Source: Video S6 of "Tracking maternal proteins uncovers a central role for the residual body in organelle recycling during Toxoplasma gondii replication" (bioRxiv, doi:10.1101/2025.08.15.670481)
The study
The authors use two-colour HaloTag pulse-chase labelling in replicating tachyzoites, which build two daughters inside each mother, to tell proteins inherited from the mother from newly made ones. They also test the role of the motor protein Myosin F (MyoF).

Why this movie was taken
It is the auxin-washout condition, alongside movies without auxin and with auxin kept on. Parasites (MyoF-mAID, MIC2-Halo) grow inside a vacuole in human fibroblasts. Auxin, which depletes MyoF, was given for 4 h before labelling and for 24 h of growth, then washed out. Magenta: maternal MIC2, a microneme (secretory organelle) protein, labelled with JF646 before invasion. Green: newly made MIC2, labelled by JF549 in the medium. White: overlap of both. Widefield, single optical plane, one panel. The clock runs from 0 h (first frame after washout) to 15 h; 31 frames, so about 30 min apart. The scale bar length is not stated for the video (1 µm in the related figure).

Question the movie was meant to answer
Where are maternal and newly made MIC2 in the vacuole after auxin removal, and does this change over time?

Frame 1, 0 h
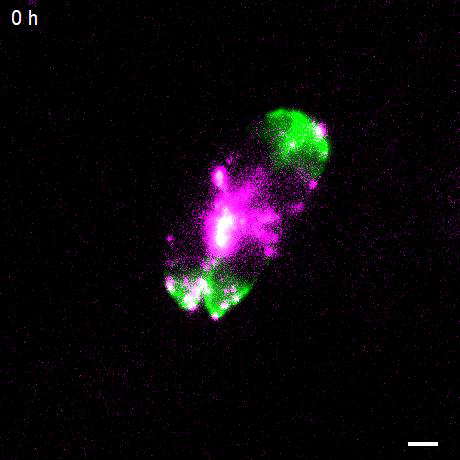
Toxoplasma tachyzoites replicate inside a parasitophorous vacuole, each mother building two daughters within herself. MIC2 is an adhesin stored in micronemes, secretory vesicles that cluster at the apical end and release it for motility and invasion. In earlier work, maternal micronemes are recycled to daughters along actin, with the residual body that joins the parasites' basal ends acting as a store (PMC6744512), and MyoF-depleted vacuoles collect micronemes there while apical micronemes stay in place (PMC7880465). The experiment asks whether maternal MIC2 that went astray without MyoF can be recovered once auxin is removed and MyoF can be resynthesised.

At washout, the two MIC2 pools are largely separated. Newly made MIC2 fills cap-like zones at opposite ends of the vacuole, two tapered and adjacent and one broader, probably the apical ends of parasites facing outward; the broad cap may hold more than one cell. New micronemes therefore seem to have reached the apex despite MyoF depletion. Most maternal MIC2 instead lies in a bright, lobed mass between the caps, where basal ends and the residual body would be expected, although no marker outlines either. The mass's lobes are nearly as saturated in maternal signal as its core yet carry little new MIC2, so the overlap in the core is probably real new MIC2 rather than bleed-through. A minority of maternal MIC2 sits as puncta within the caps, so inheritance did not fail completely.

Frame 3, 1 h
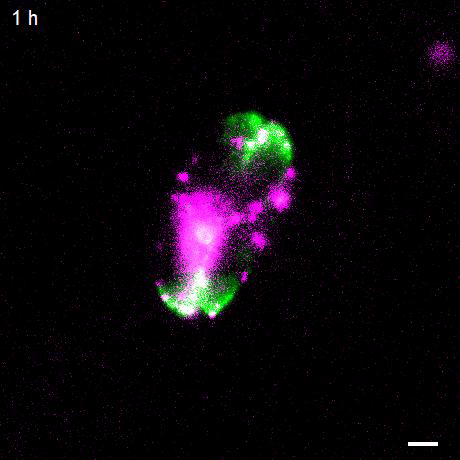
The maternal MIC2 outside the caps is mobile within the first hour, but the parasites have not clearly recovered it. The lobed mass became a wedge whose narrow end now reaches the cleft between the two adjacent caps, where maternal and new MIC2 overlap. On its other flank, several discrete maternal clumps now lie between the mass and the broad cap. An extension toward that cap formed and was gone within the hour, so the movement has no consistent apical direction yet.

Myosin or actin-based transport could be starting as MyoF returns, but MyoF is not imaged. Vesicles shifting within a connected residual body, or parasites tilting through the single focal plane, would look similar; the mass's blurred edge suggests part of it is out of focus.

New MIC2 stays concentrated in the caps, so the apical stores persist. The broad cap now shows a notch and two lobes, which supports it holding two parasites, though a division stage cannot be read from MIC2 alone.

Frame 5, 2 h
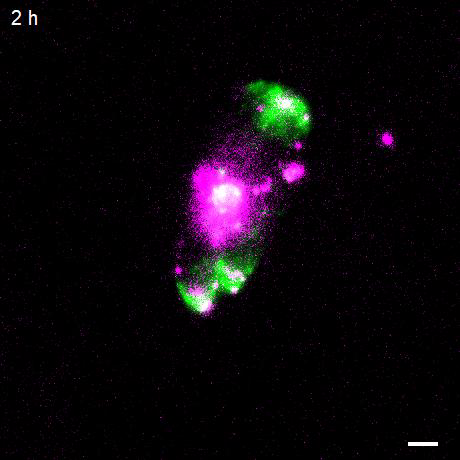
The parasites have still not recovered most of the maternal MIC2, which has drawn back into a compact central mass rather than advancing into the caps. Its narrow extension to the cleft between the two adjacent caps is gone, so that contact was transient. Several flank clumps have merged, dispersed or left focus, but a large one persists beside the broad cap without entering it.

The overlap in the core is tighter but no larger than an hour ago, so new MIC2 is not yet building up there. It is unlikely to be bleed-through: the flank clump, and a maternal-only particle outside the vacuole, are about as bright in maternal signal but carry little or no new MIC2. Some new MIC2 is therefore probably misdelivered to the central compartment or held there with maternal material.

The caps lie farther apart and the two adjacent ones are more distinctly separated, as expected if parasites are growing or reorienting around a shared basal centre. Each still holds maternal puncta near its tip, alongside new MIC2. These may be micronemes that were inherited earlier, and the frames do not show them arriving from the mass.

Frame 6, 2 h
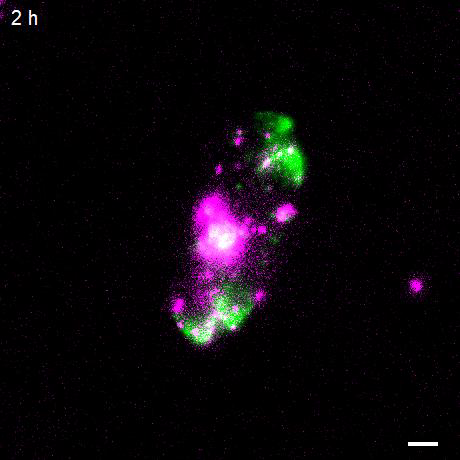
The parasites have not begun to break up the central maternal store in any way that can be told from focus. More separate maternal puncta are visible around it than 30 min ago, several beside the broad cap and one on each outer flank of the adjacent pair, but similar numbers were visible at 0 and 1 h. The mass looks smaller and two-lobed, with maternal signal roughly a sixth lower in a single step. Returning MyoF could be moving vesicles out along actin, but a change of focal plane would do the same. The large flank clump has kept its place relative to the core as the whole vacuole shifted, so it shows no directed transport.

The broad cap has resolved into two zones of new MIC2, strengthening the case for two parasites. Maternal puncta line the inner edge of one, overlapping new MIC2; they may be inherited micronemes or recent arrivals. The opposite caps are closer again, so their earlier separation probably reflected reorientation or tilt, not growth. Overlap persists in the core, consistent with some new MIC2 remaining there.

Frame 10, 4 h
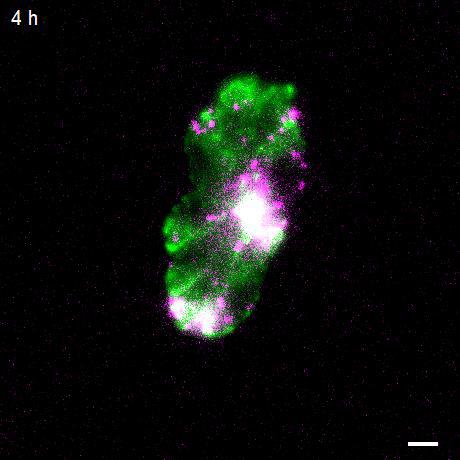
The parasites are growing and making MIC2: new MIC2 signal in the vacuole has risen about 2.4-fold since 2 h and the outline has widened by roughly 40%, more than tilt readily explains. Newly made MIC2 extends well beyond the original end caps, along the flanks and faintly through the cell bodies, with discrete zones on one flank that appeared at about 3 h and persisted. These are probably additional apices or budding daughters, though no daughter marker is shown and rotation may have exposed some. The vacuole probably holds more parasites than the four suggested earlier.

Maternal MIC2 now overlaps strongly with new MIC2 at the tip of the formerly adjacent caps, and maternal puncta line both sides of the opposite end. This fits partial recovery as MyoF returns, but the tip signal brightened, faded and brightened again, so focus contributes and no vesicle was followed from the mass.

The central mass persists, pushed to one side. Its region of overlap has grown more than fourfold while its maternal signal barely changed, so bleed-through cannot explain the gain. New MIC2 is accumulating in or over the central store, which has not been cleared.

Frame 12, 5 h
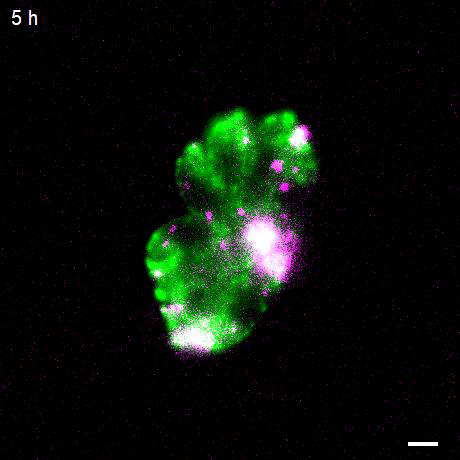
The parasites now resolve into separate cells with their own MIC2-loaded ends: the formerly broad cap has become three lobes divided by clefts, each with new MIC2 toward its outer tip, and new MIC2 also lines the flank facing away from the mass. This strengthens the case for more than four parasites, although a shift in tilt could expose cells that were already there.

Maternal MIC2 now sits with new MIC2 in a compact, bright patch near the tip of one lobe, where 30 min earlier there was only a faint spot. Maternal micronemes may have gathered there as MyoF returns, but an apex coming into focus is equally plausible. The cluster on the opposite side of this end has largely gone, so the puncta I took as possible recovery were not stably retained in view. Overlap at the other end of the vacuole persists, shifting inward and back.

The mass remains bright, two-lobed and rich in overlap, but it covers about a third less area than at 4 h and carries about a fifth less maternal signal. Some maternal MIC2 may have left it or turned to another depth. No matching maternal gain is seen elsewhere, so recovery is not shown.

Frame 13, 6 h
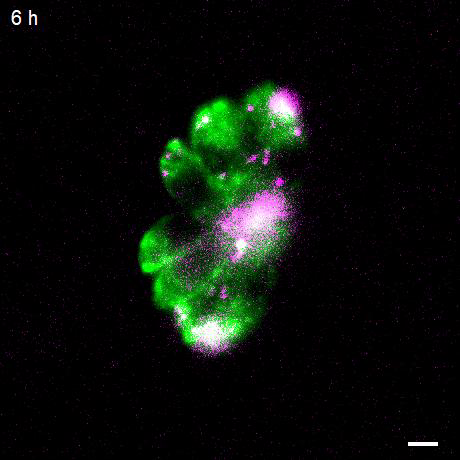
The parasites are separating further: the lobes at the formerly broad end now bulge apart around deeper clefts, and a rounded, MIC2-loaded end stands out on the flank. This fits growth or late budding, with tilt still possible.

Maternal MIC2 at the tip of one lobe now forms a larger patch, which could mean more maternal micronemes are gathering there as MyoF returns. However, the patch has blurred, and its maternal-only part lies on the outer side of the new MIC2, so defocus or stray material at the parasite's edge could also explain it. Small maternal puncta lie between this lobe and the mass, but their direction cannot be followed.

The mass has become diffuse, leaving one compact overlap spot at its inner edge. The total signal of each MIC2 pool there is nearly unchanged from 30 min ago, so the store has blurred, probably by leaving the focal plane, rather than lost material. The weaker overlap is part of the same blur and does not argue against new MIC2 being held there. Strong overlap persists at the opposite end.

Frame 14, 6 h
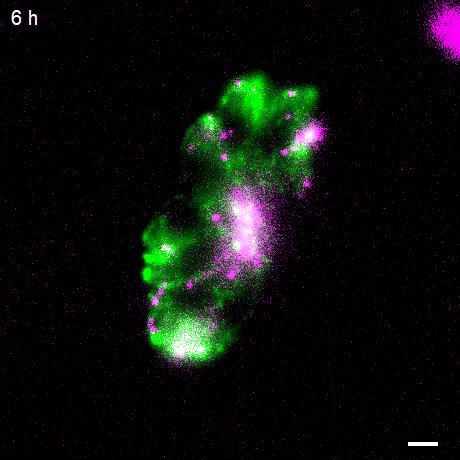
The parasites have not dispersed the central maternal store. It is now stretched along the vacuole's long axis and still soft-edged, with about as much maternal signal as 30 min ago, so the change is one of shape or orientation rather than loss. Overlap runs through its core, with distinct spots at its inner edge. A maternal-only object outside the vacuole, just as bright, shows almost no new-MIC2 signal, so these spots are new MIC2 in or over the store rather than bleed-through.

Maternal puncta now sit along the flank, and a faint maternal strand with one punctum runs from the mass toward them. Vesicles could be moving outward as MyoF returns, but a rotating vacuole would also reveal such a line, and no punctum was followed along it. The flank's smooth MIC2-loaded end has become several patches, perhaps separate apices or daughters.

At the lobed end, the large maternal patch has shrunk and now lies on the outer side, below a tip carrying mainly new MIC2. This weakens my reading of it as apical gathering.

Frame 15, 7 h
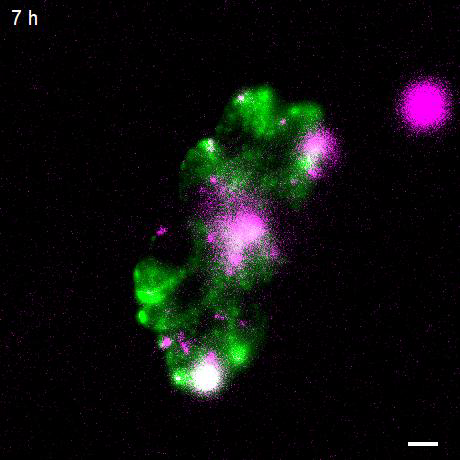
At one end of the vacuole, both MIC2 pools now sit in a single compact, intense body, where 30 min earlier their overlap spread across most of the end. Micronemes may have gathered at one parasite's apex, but refocusing of the same store would also sharpen it. The new-MIC2 foci on either side of it carry little maternal MIC2, and only the mostly maternal patch beside the lobed end rivals it, so maternal MIC2 is shared very unevenly among the parasites. A misplaced aggregate therefore remains possible, and saturation hides the true ratio.

Maternal puncta that lined the flank now lie partly deeper inside this end, and the strand from the mass is gone, so nothing supports sustained outward transport along it. The flank's patches have merged into a cap tapering inward, more like one apex than several daughters.

The central mass persists with a wider maternal haze. Its discrete overlap spots are no longer visible, but new MIC2 still spreads diffusely through it, while the equally bright maternal-only object passing outside the vacuole shows almost none. The store therefore probably still holds new MIC2, blurred by depth.

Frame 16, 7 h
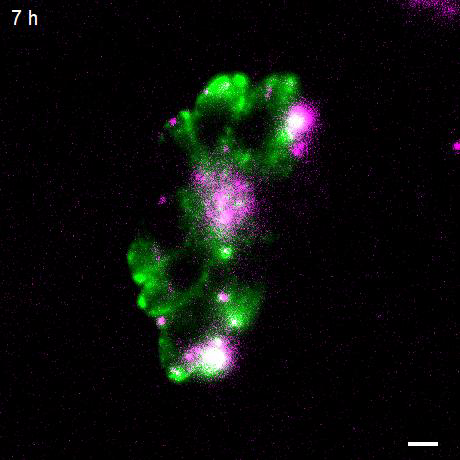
The parasites keep loading new MIC2 along their outer edges. It now also outlines dark, rounded interiors at both ends of the vacuole, which are probably nuclei or other regions that exclude micronemes. The sharper rims suggest that these cells have come into better focus.

The central maternal store looks more granular and carries about a fifth less maternal signal than 30 min ago. Material may be leaving it as MyoF returns, but its edge is also the softest so far, so a shift in depth is as likely. Between it and the far end, two small spots now carry both MIC2 pools. They could be vesicles in transit or newly focused micronemes, and no path from the store is visible.

The maternal patch beside the lobed end brightened and overlaps new MIC2 on its inner side, but its outer part and a neighbouring clump remain maternal only, so apical recovery is still uncertain there. At the opposite end, the compact body now has a maternal-rich shoulder, so what looked like a single gathered store is more complex. The flank cap again shows several foci, which weakens my single-apex reading.

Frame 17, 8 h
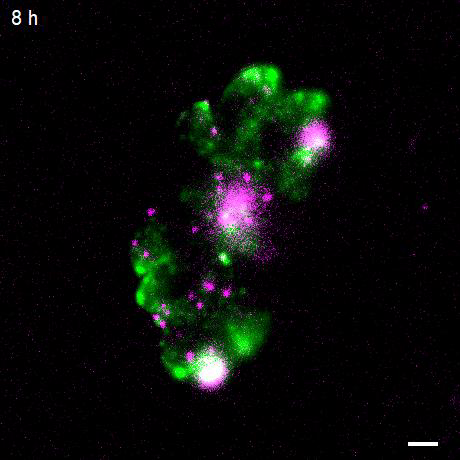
The parasites show many scattered maternal puncta, about 25 in this plane compared with about 16 half an hour ago, several between the central store and the far end and others along the flank cap. A similar number was visible at 6 h, so this is not clearly a new dispersal. Most carry little new MIC2, so they look like separate maternal vesicles rather than mixed microneme clusters. Returning MyoF could be moving them along actin out of the store, whose rim is also dotted with puncta. However, the outlined dark interiors have blurred at the same time, so a new focal plane could have exposed vesicles already there, and none is followed into an apex.

The store is sharp again, but its maternal signal has not come back: it is about a quarter lower than an hour ago and covers less area. Focus alone therefore no longer explains the dimming, and some maternal MIC2 has probably left the store or this optical section. One dual-labelled spot beside it has stayed in place, arguing against rapid transit.

At the lobed end, the cells splay further apart, each tipped with new MIC2. The large maternal patch there remains mostly maternal, and the intense dual-labelled body at the opposite end has rounded up, so maternal MIC2 is still unevenly shared.

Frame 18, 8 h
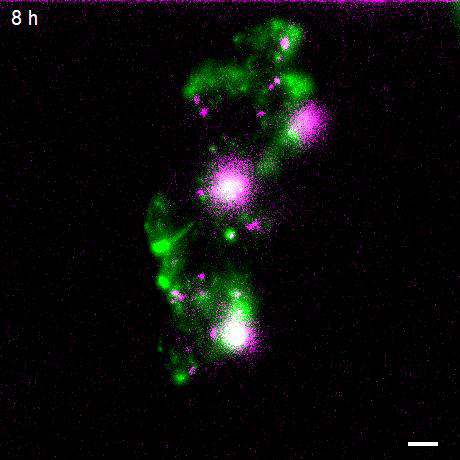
The parasites have rearranged, but they have not redistributed their large maternal MIC2 stores. The lobed end has moved away from the centre, and one of its tips now holds a bright maternal punctum within new MIC2. That could be a recovered microneme cluster, though its arrival was not seen.

Most of the maternal puncta between the central store and the far end are gone from view, with a few remaining near the flank. They did not visibly gather in apices, so the scatter I described 30 min ago was probably largely a change of focal plane. The store is rounder with strong overlap in its core, and the dual-labelled spot still sits beside it, again arguing against rapid clearance.

The intense dual-labelled body has moved inward, away from a small tip of new MIC2 that stayed put, and now abuts a different cap. It therefore was not fixed to that tip's apex. On the flank, new MIC2 forms two strong foci, one with a thin inward line, possibly vesicles along a cell edge or cytoskeletal track.

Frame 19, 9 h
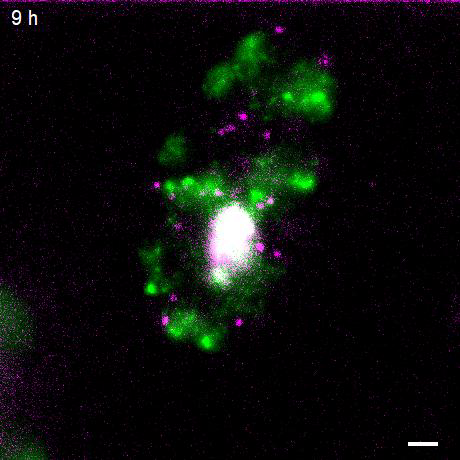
The parasites' large MIC2 stores have been rearranged: where three separate bodies were visible 30 min ago, one intense, elongated body now lies among the parasites. The central store and the dual-labelled body may have merged or come to overlap within a connected basal compartment. The large maternal patch beside the lobed end is gone from view, but without intermediate frames its fate is unknown. Nearly all the MIC2-loaded ends also changed position, and blurred signal appeared at the field edge, so the vacuole probably rotated or shifted in depth. This is not evidence of clearance.

Overlap now fills most of the body. The earlier lobed-end patch was strongly maternal with little overlap, so bleed-through alone is a less likely explanation; new MIC2 is probably held here too, though saturation hides the ratio.

New MIC2 occupies roughly eight or more discrete zones, supporting a larger parasite number. Maternal puncta remain scattered between them, some beyond their outer edges, and few coincide with new MIC2, so widespread apical recovery is still not evident.

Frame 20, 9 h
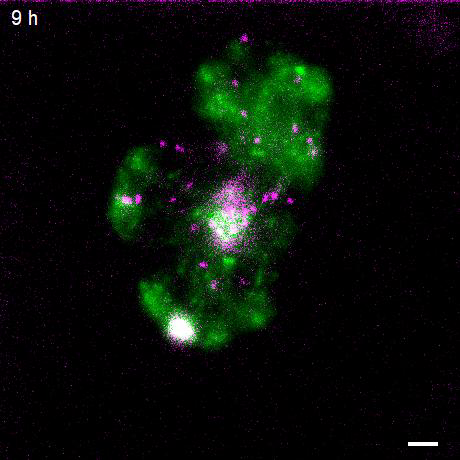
The parasites again hold two separate MIC2 stores, so I was probably wrong to suggest that they had merged; the vacuole's rotation more likely stacked one over the other. The third store, the large maternal patch beside the lobed end, has not reappeared, so it dispersed or turned out of the plane. A compact, intense dual-labelled body sits beside an outer cap of new MIC2, at about half the area it had before the rotation. The central store is diffuse, with maternal MIC2 dominating one side and overlap the other, although its total maternal signal is close to that before the rotation, so its look mainly reflects defocus. The uneven mixture in this less saturated view supports some new MIC2 being held in the central store.

Maternal puncta are scattered among the parasites. A pair lies in or beside the flank cap, several lie over the group of parasites at the far end, and a short row lies beside the store. These could be vesicles redistributed as MyoF returns, but the whole vacuole has reoriented and none can be traced. New MIC2 at the far end now forms a broad, hazy zone rather than crisp tips, probably from overlapping, out-of-focus cells, so apical recovery remains unproven.

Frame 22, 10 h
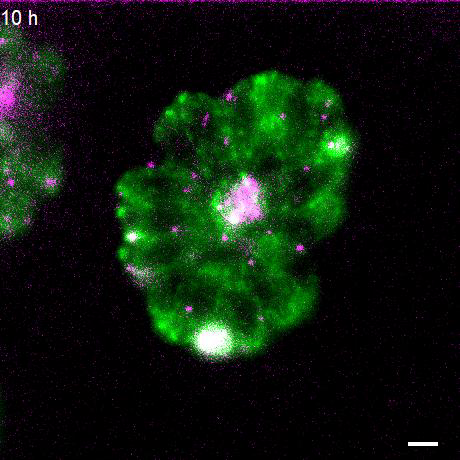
The parasites now form a clear rosette: new MIC2 marks their outward-facing ends, dark, microneme-poor regions lie behind, and the maternal store sits at the hub. This is the best support so far for the store lying in a shared basal compartment or residual body, and it fits the hazy far end having been overlapping, unfocused cells. The rosette probably came into view by rotation and refocusing, though growth may contribute.

Maternal MIC2 also overlaps new MIC2 in small spots at two outer ends, one in the flank cap and one in a bright tip across the rosette. Both spots are seen at successive times, so some apices probably hold maternal micronemes stably, whether inherited or recovered. Puncta around the hub's rim 30 min ago are now fewer there, but none can be traced outward.

The hub holds both pools, with maternal MIC2 in excess at its centre and new MIC2 along its rim. Its maternal signal has hardly changed since 9 h, and the large dual-labelled body still sits at the periphery, so recovery is partial at most. A neighbouring vacuole entering the field also has a strong maternal mass among new MIC2, so such retention is not unique to this vacuole.

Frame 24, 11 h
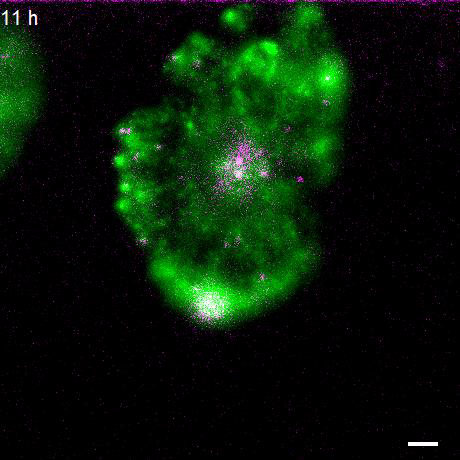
The parasites keep their rosette, with new MIC2 at the outer ends and the maternal store at the hub. The hub stays compact for about half an hour, then becomes dim and granular around a few brighter puncta. Release of maternal micronemes as MyoF returns is possible, but the dual-labelled peripheral body and its surrounding cap blur over the same step, so defocus is the likelier cause. No maternal gain at the apices matches the loss.

New MIC2 briefly forms a patch at the hub's edge with little maternal signal, which bleed-through cannot explain. Some new MIC2 therefore probably lies at or beside the hub.

The flank cap resolves into a row of foci, probably several neighbouring apices, but its dual-labelled spot is gone, so I was too quick to call both apical spots stable. Only the tip across the rosette retains one. Cells at the end opposite the peripheral body splay apart and further lobes appear there, through growth, rearrangement or tilt.

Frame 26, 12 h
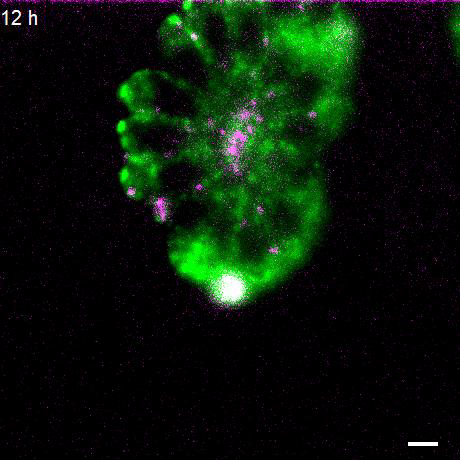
The parasites' rosette now resolves into individual cells. Along the flank, each cell carries new MIC2 at its outward tip and a dark, microneme-poor body behind it, with thin lines of new MIC2 along the cell margins running toward the hub. This supports my reading of the flank foci as neighbouring apices.

The hub has not regained its maternal MIC2 now that its surroundings are back in focus. The dual-labelled peripheral body has recovered most of its signal after the last dip, but the hub stays about 40% below its level an hour and a half ago, so neither defocus nor bleaching alone explains the loss. It holds a cluster of separate, mostly maternal puncta, with more scattered between it and the apices. It also looked granular between 9 and 10 h before tightening, so the lower signal is better evidence of loosening than the texture. Vesicles may be leaving as MyoF returns, though a different optical section remains possible and no punctum can be traced outward.

A compact maternal punctum at the outer edge beside the flank cells, visible 30 min ago, is now an elongated, mainly maternal clump in front of a dark body. It could be a parasite apex rich in maternal micronemes, or stray material between cells. The dual-labelled peripheral body stays intense and rounds up, so that large store has not been redistributed.

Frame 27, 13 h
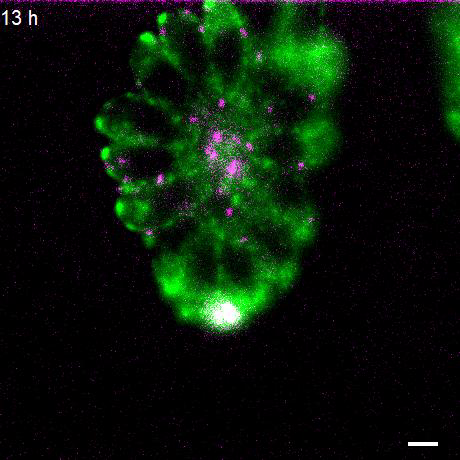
The parasites' central maternal store stays fragmented. The hub, compact and elongated 30 min ago, now holds several separate, mostly maternal puncta spread over a wider haze, while the flank cells around it remain sharply resolved. This supports real loosening, perhaps as MyoF returns, over defocus alone, although a different section through the hub could look similar.

Some maternal puncta lie in the outer half of one flank cell, behind its tip of new MIC2, and a brighter one sits at the margin with its neighbour. They could be micronemes moving outward, but the tips themselves remain mainly new MIC2, so apical recovery is not shown. The elongated clump at the outer edge has shrunk to a small punctum beside new MIC2, so I can no longer favour a stable, maternal-rich apex there.

The dual-labelled body remains intense but has become irregular. Behind it, new MIC2 now outlines two dark cell bodies with a thin line between them, and the body lies near their shared boundary, so it may not belong to a single apex.

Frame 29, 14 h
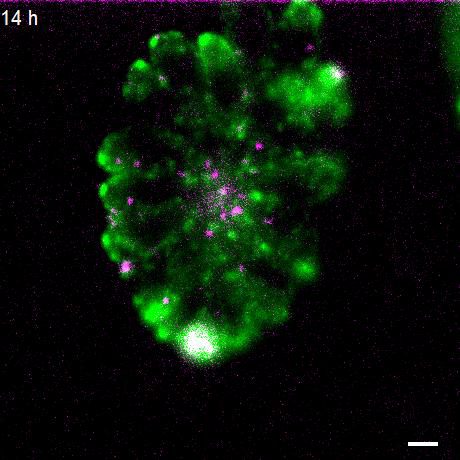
The parasites' central maternal store has not re-formed as a compact mass: the hub stays a haze with separate puncta while nearby flank tips remain sharp. Its maternal signal is about half that at 10 h, whereas the peripheral dual-labelled body has lost much less. This difference strengthens the case for real loosening over bleaching, possibly as MyoF returns, although no punctum can be followed outward. A few small maternal puncta now lie in the outer halves of several flank cells, behind tips that still hold mainly new MIC2.

Several foci of new MIC2 with little maternal signal now ring the hub, which bleed-through cannot explain. They may be newly made micronemes or vesicles inside the cells, or possibly forming daughter apices, but no daughter marker is shown.

Maternal MIC2 now overlaps new MIC2 at a sharp tip in the group across the rosette, where 30 min earlier there was only blurred new MIC2 with a maternal haze. A tip there carried a maternal spot between 10 and 11 h, so refocusing is likelier than fresh recovery. A maternal punctum inside the cap beside the dual-labelled body persists for about half an hour. The spot at the flank's outer edge has brightened again and stayed, so its earlier shrinkage was probably a focus effect. The large dual-labelled body remains intense, so recovery is still uneven.

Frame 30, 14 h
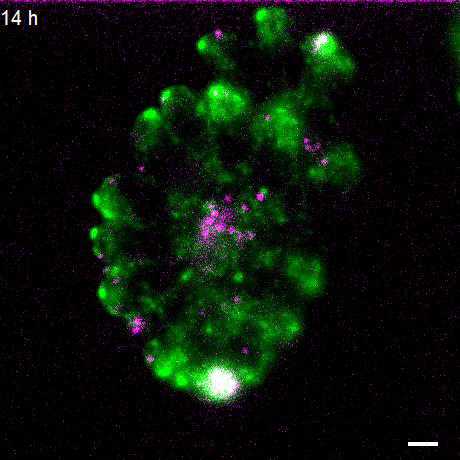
The parasites' central maternal store has partly drawn together again: the hub's scattered puncta now form a tight, mostly maternal cluster with a short row of puncta trailing from one side. It is still made of separate puncta, so the store stays loosened rather than restored, but I overstated a steady dispersal. The row could be vesicles moving along actin as MyoF returns, yet one frame gives no direction.

The rosette cells opposite the dual-labelled body separate widely, and several tips of new MIC2 now lie beyond them. These may be splayed cells, a deeper layer or the neighbouring vacuole, so the dual-labelled tip among them cannot be firmly matched to the earlier one. One rosette cap now has small overlap spots near its tip, a possible apical gain.

The punctum in the cap beside the dual-labelled body now appears at that cap's outer edge, if it is the same one. The body itself and the maternal clump on the flank persist, so recovery remains uneven.

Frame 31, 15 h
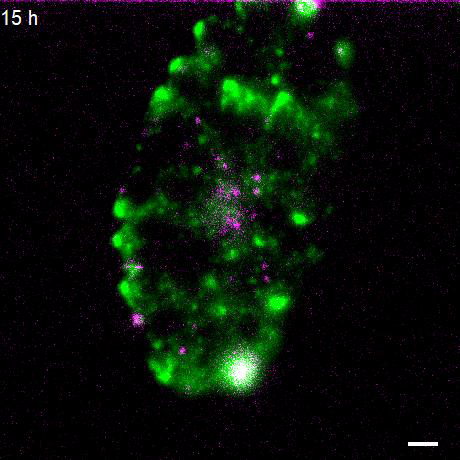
The parasites end the movie with only partial, uneven evidence of maternal MIC2 recovery. The hub's tight cluster has given way to a weak haze of both MIC2 pools with a few maternal puncta, the weakest the hub has been, while nearby flank tips stay sharp. This again fits a loosened store, perhaps through transport as MyoF returns, although a different section through the hub could contribute and no punctum is followed to an apex.

New MIC2 still dominates most outward tips, and several small foci with little maternal signal persist around the hub. The overlap spots I called a possible apical gain in one rosette cap are no longer evident, so that gain is unsupported. A bright dual-labelled tip across the rosette, probably the one seen over the past hour, is now at the edge of the field, so some maternal MIC2 may remain at an apex there. A short maternal streak on the flank is thinner than any resolved punctum and is probably noise.

The dual-labelled body remains intense, though blurrier, and the maternal clump on the flank persists, so these two deposits were not cleared by 15 h.

